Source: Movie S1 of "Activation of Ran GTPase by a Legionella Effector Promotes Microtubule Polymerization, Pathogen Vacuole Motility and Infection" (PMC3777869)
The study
L. pneumophila grows inside amoebae and macrophages in a membrane-bound compartment, the Legionella-containing vacuole (LCV). The authors study LegG1, a bacterial protein delivered into host cells that resembles a eukaryotic activator of the small GTPase Ran, and compare wild-type bacteria with a mutant lacking legG1.

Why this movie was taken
It is the wild-type recording of a pair; the other shows the legG1 mutant. Living Dictyostelium discoideum amoebae make calnexin-GFP (green), a marker of the endoplasmic reticulum and LCV membrane. The bacteria make DsRed (red). A grey signal is also visible; the paper does not say what it is. Cells were infected at 10 bacteria per amoeba, kept at 25 °C and placed under an agar overlay. Confocal imaging began two hours after infection, with one image every 15 s, stated to last 5 min; the file has only 16 frames. Single panel, no printed clock. The caption gives a 1 µm bar, but none is evident in the frames seen.

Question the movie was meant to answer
How do vacuoles containing wild-type bacteria behave inside the amoebae over a few minutes, and do they change position?

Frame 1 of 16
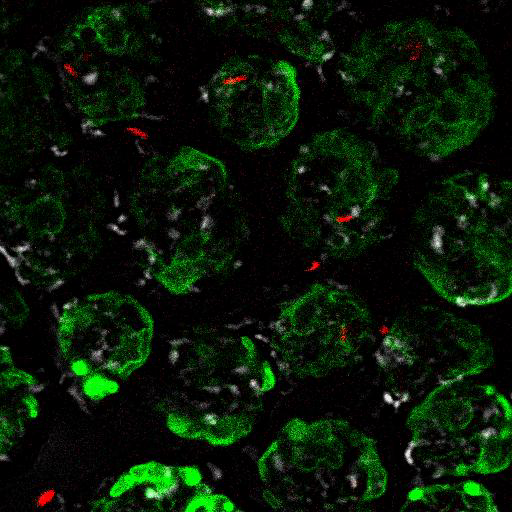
Legionella survives inside Dictyostelium by diverting its phagosome away from digestion and remodelling it into an LCV that acquires ER membrane. To do this, the bacterium injects effector proteins into the host through its Icm/Dot secretion system. One of these, LegG1, resembles an activator of Ran, a GTPase best known for nuclear transport and spindle assembly but also linked to microtubule organisation in the cytoplasm. In amoebae, motors carry vesicles along microtubules, so an effector acting on Ran could plausibly affect whether an LCV travels. This wild-type recording provides the reference for that comparison.

Two hours into infection, the host ER is spread through rounded, closely spaced amoebae, with calnexin-GFP marking a network, peripheral sheets and rings that are probably nuclear envelopes. A few cells hold intense calnexin masses, perhaps ER stacked by high marker expression. DsRed bacteria are sparse: single rods lie within several amoebae, while others sit between cells and appear not to have been taken up. None of the internal rods has an unmistakable calnexin rim in this optical section, so their location suggests LCVs but does not establish their ER coating. The unidentified grey signal dots the cell interiors and borders. One frame cannot show movement, so these internal rods are starting positions to track.

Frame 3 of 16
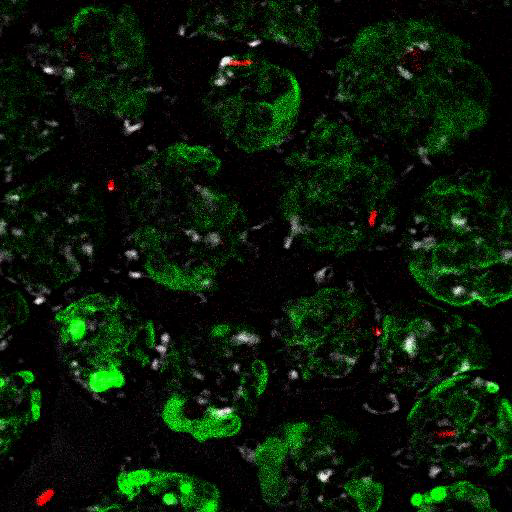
The amoebae are moving their internalised bacteria over micron distances within seconds, the behaviour expected if LCVs are being carried by the host. In the central cell the rod first swings round almost in place, then shifts toward the cell edge by about one and a half of its own lengths in the next 15 s. In the small rounded cell above it, the rod also turns, then ends up at the cell margin beside patches of the unidentified grey signal. A third rod comes into the section in a calnexin-bright cell and moves a little further inward. The large amoeba's bacterium, a diffuse DsRed patch rather than a crisp rod, barely shifts, so mobility differs between bacteria.

One extracellular rod stays fixed, which argues against stage drift. Others between cells do not: one slides by most of its length and then leaves the section, and another vanishes from its place within 15 s while a compact rod, possibly the same one, appears some two and a half rod lengths away. Displacement alone therefore does not mark an LCV. Microtubule motors are a plausible driver for the internal rods, the turns perhaps reflecting changes in motor attachment. However, the host ER also remodels quickly, with calnexin rings and sheets appearing and vanishing, so cytoplasmic flow or cell deformation could contribute. The moving rods still lack a clear calnexin rim.

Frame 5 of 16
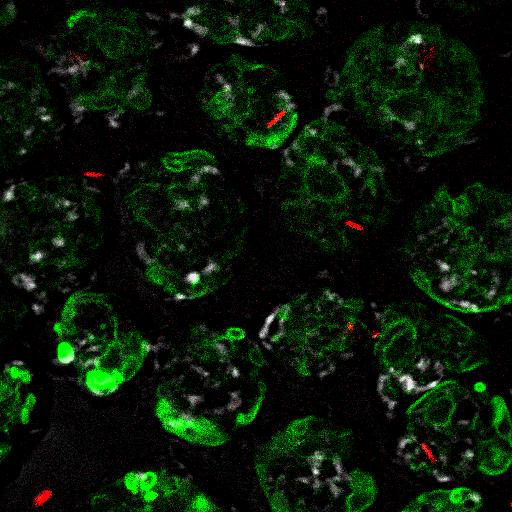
The host keeps carrying its bacteria, and one makes the longest internal run so far. In the small rounded amoeba, the rod leaves the margin and crosses almost two of its own lengths in 15 s, then about one more, stopping beside the calnexin-rich ER sheet on the opposite side. The first leg is roughly 0.2–0.25 µm/s if a rod is about 2 µm long, within the range of motor transport, though this cell also changes shape and its ER rearranges. The rod in the central cell turns, then comes back inward from the edge. Such a reversal would fit opposing dynein and kinesin pulls, but cytoplasmic flow could do the same. In the calnexin-bright cell the rod rotates and shifts among structures that give the unidentified grey signal, while the large amoeba's bacterium again moves little.

One rod lying between cells also turns and shifts, probably pushed by or attached to a neighbouring amoeba, so displacement alone does not prove vacuole transport. No moving rod shows a convincing calnexin rim.

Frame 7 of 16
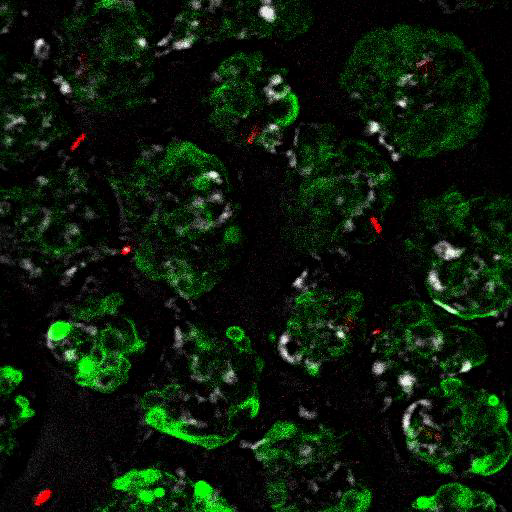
The amoebae keep moving their bacteria in short, direction-changing bursts. In the central cell, the rod travels almost two of its own lengths outward to the cell edge in 15 s, then turns and slides about one length back along the margin. In the small rounded amoeba, the rod barely shifts beside its ER sheet for 15 s, then moves away by about a length and dims, probably leaving the optical section. The calnexin-bright cell's rod turns sharply and then fades too, so motion in depth is being missed. The large amoeba's bacterium again creeps only slightly. Such stop-and-go reversals would fit motors switching on and off microtubules, which are not labelled here.

Two observations weaken that reading. The rod between cells moves as far as the internal ones, while another extracellular rod stays fixed, so cell surfaces can also push or carry bacteria. In one amoeba, bright calnexin masses relocate by microns as its ER network rearranges, showing that bulk motion of contents is substantial.

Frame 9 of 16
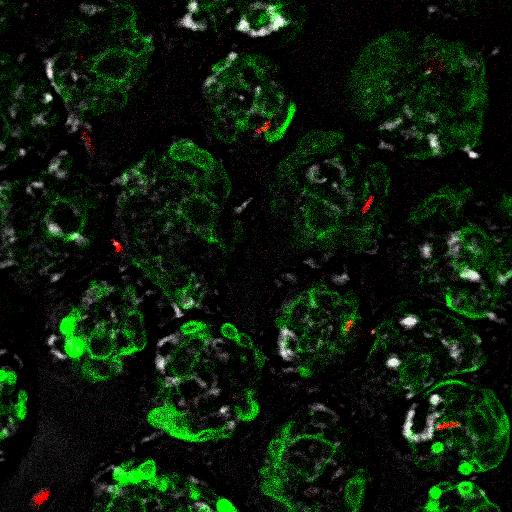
The infected amoebae keep repositioning their bacteria, again changing direction. In the central cell, the rod runs about one and a half of its own lengths along the margin in 15 s, turning broadside, then pivots again and slips slightly inward. The rods that faded in the small rounded amoeba and the calnexin-bright cell return, the first beside the bright ER sheet. This supports movement in and out of the optical section, so tracks in the plane understate travel. The calnexin-bright cell's rod then swings about a quarter turn in 15 s.

A rod in another rounded cell stays nearly fixed as it sharpens, overlapping calnexin. This is the best hint so far of ER contact, though no closed rim is resolved.

Motor attachment could explain the runs and turns, but two bright calnexin masses in an amoeba without a visible bacterium also come together over microns. Host contents therefore move comparably without a visible LCV, leaving LegG1's contribution for the mutant recording.

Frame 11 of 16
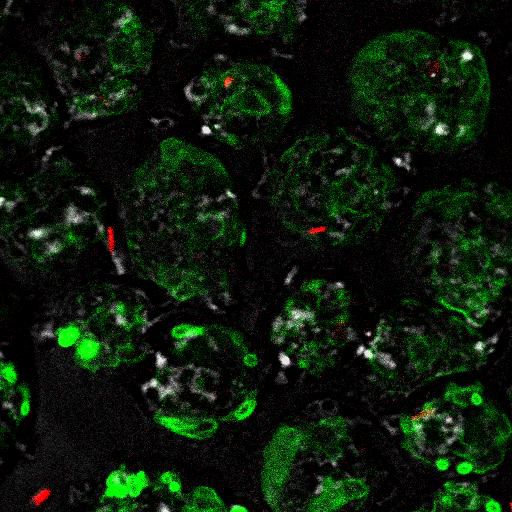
The amoebae again carry bacteria across much of their interiors, one with the fastest internal run yet. In the small rounded cell, the rod leaves the peripheral ER sheet and crosses about two of its own lengths in 15 s, matching its earlier crossing in the other direction, then slows to well under a length. The bright part of the sheet does not simply stay behind: it slides along the cell margin by more than a rod length during the fast run and rests while the rod slows. Shared flow or rotation of the cell's contents could therefore account for part of that run. In the central cell the order is reversed: the rod pivots with little travel, then runs about two and a half lengths through the cell's edge region while the cell itself hardly shifts. With 2 µm rods, these runs are about 0.25–0.35 µm/s, compatible with microtubule motors, although local streaming remains possible.

In the calnexin-bright cell, the rod tips nearly end-on within a cup of grey signal, then reaches the margin, where it overlaps calnexin, while nearby calnexin spots do not follow it. The large amoeba's bacterium again hardly moves. The rod that hinted at ER contact fades, probably out of focus. Neither overlap shows a closed rim, so calnexin coating remains unproven.

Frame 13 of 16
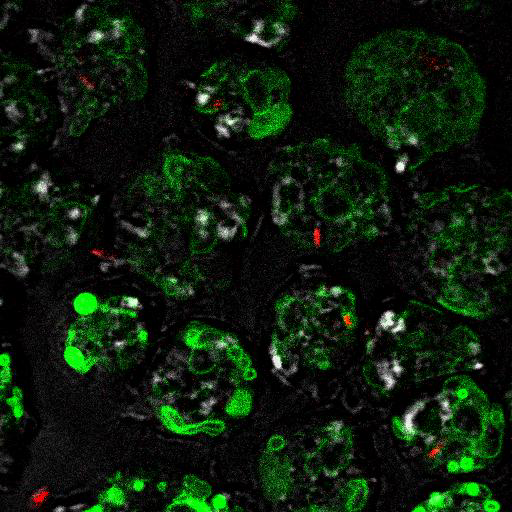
The central amoeba shuttles its bacterium inward and back out within 30 s. The rod turns and runs about one and a half of its own lengths to the side of a calnexin ring, probably the nuclear envelope, then returns slightly farther to the margin. The ring hardly moves during the return leg, which fits motor transport better than whole-cell flow. It is not clearly in the section at the start of the trip, however, so the inward leg cannot be judged against it, and a local current remains possible. In the calnexin-bright cell, the rod pivots, then crosses toward ER spots that stay nearly in place. The small rounded cell's rod covers most of a length, then fades as its ER sheet broadens; the large amoeba's again stays put.

The rod overlapping calnexin refocuses near its earlier site, suggesting stable ER contact but still without a closed rim. The paired calnexin masses in the amoeba without a visible bacterium separate again, and the rod between cells swings sharply. In a further amoeba, a rod comes into focus just inside the margin, close to where another rod had lain outside it 30 s before. This could be uptake, or a bacterium already inside returning to the section. Movement alone therefore does not identify LCV transport.

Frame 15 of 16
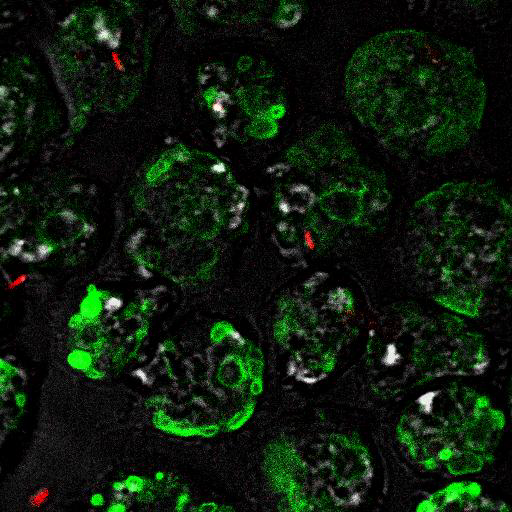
Wild-type bacteria still move unevenly within their hosts. The amoeba whose rod had just come into focus inside its margin now carries it about one and a half of its own lengths, then almost as far again in a new direction, turning each time. The central cell's rod pivots twice but barely travels, like cargo held while its attachments change. The small rounded cell's rod sharpens, then appears compact against bright grey signal, probably tilted end-on. The calnexin-bright cell's rod rotates and vanishes, and the ER-associated rod fades near its site, both probably leaving focus. The large amoeba's bacterium stays put.

The rod between cells advances steadily, roughly two lengths per 15 s in one direction, probably dragged by a neighbouring surface, unless it lies in a thin, ER-poor extension. In an amoeba without a visible bacterium, a calnexin ring, probably the nuclear envelope, also shifts by more than a rod length as the cell reshapes. Motor-driven LCV transport therefore remains plausible but unproven.

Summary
Wild-type *L. pneumophila* lives in host vacuoles that can recruit ER and that LegG1, through Ran, could tie to microtubules. From about two hours after infection, across 15 complete frames (0 to 210 s; the sixteenth is almost entirely blank), several amoebae moved their bacteria continually but unevenly. The central amoeba's rod turned and shifted by 30 s, reversed by 60 s, ran about 2.5 rod lengths at 135–150 s, went inward beside a probable nucleus and back out by 180 s, then pivoted with little travel by 210 s. The small rounded amoeba's rod crossed the cell at 30–45 s and returned at 120–135 s, about two lengths each time. If rods are 2 µm long, the fastest internal runs reached about 0.25–0.35 µm/s, within the range of motor transport. The large amoeba's bacterium and the rod overlapping calnexin stayed near their starting sites. Meanwhile the host ER reshaped constantly, and in the small cell an ER sheet slid during the return run, so motors, if acting, probably worked alongside flow and cell deformation.

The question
Yes, many internal wild-type bacteria change position, by stop-and-go runs, pivots and reversals over microns, while a few stay nearly still. Frames 1, 5, 9, 11 and 15 show this for the central and small rounded amoebae, and frames 11–13 show the inward and outward trip. A nearly fixed extracellular rod argues against stage drift. The movie answers only partly. No moving rod has a resolved calnexin rim, so its vacuole is inferred. Rods leave focus, microtubules are unlabelled, and ER masses and rods between cells also move by microns. In the paired mutant recording most rods shift less than a tenth of their length between frames, where the wild-type central rod typically shifts about one length. But the mutant-infected amoebae's whole ER is also far stiller, so two recordings alone cannot assign the difference to LegG1. Later work with more than 50 vacuoles per strain again found LCV motility roughly halved without legG1 (PMC7157520).

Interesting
The large amoeba's DsRed signal is diffuse and nearly stationary, whereas crisp rods travel (frames 1–15). It might be a bacterium being digested, held in a different compartment, or simply out of focus. Confidence is low; z-stacks with lysosomal and viability markers would tell.

The most stationary internal rod lies against calnexin from the start and overlaps it strongly when in focus (frames 2, 9, 12–14), at up to several times the nearby signal. ER attachment might anchor a vacuole. However, the mobile rod in the calnexin-bright cell also overlaps calnexin at times (frames 8 and 11), so ER contact need not stop movement. Confidence is low, from one nearly still example. Tracking many LCVs in 3D, with calnexin coverage and microtubules measured together, would test it, as would nocodazole.

Rods between cells turn and travel, some as far as internal ones, while another extracellular rod stays put. Neighbouring amoebae may drag surface-bound bacteria before uptake, or the rods may lie in thin extensions lacking ER. One disappears beside an amoeba shortly before a rod comes into focus just inside it (frames 10–12), which could be uptake. I am confident of the motion, not its cause. A plasma-membrane marker and antibody staining of bacteria without permeabilising the hosts would separate these.

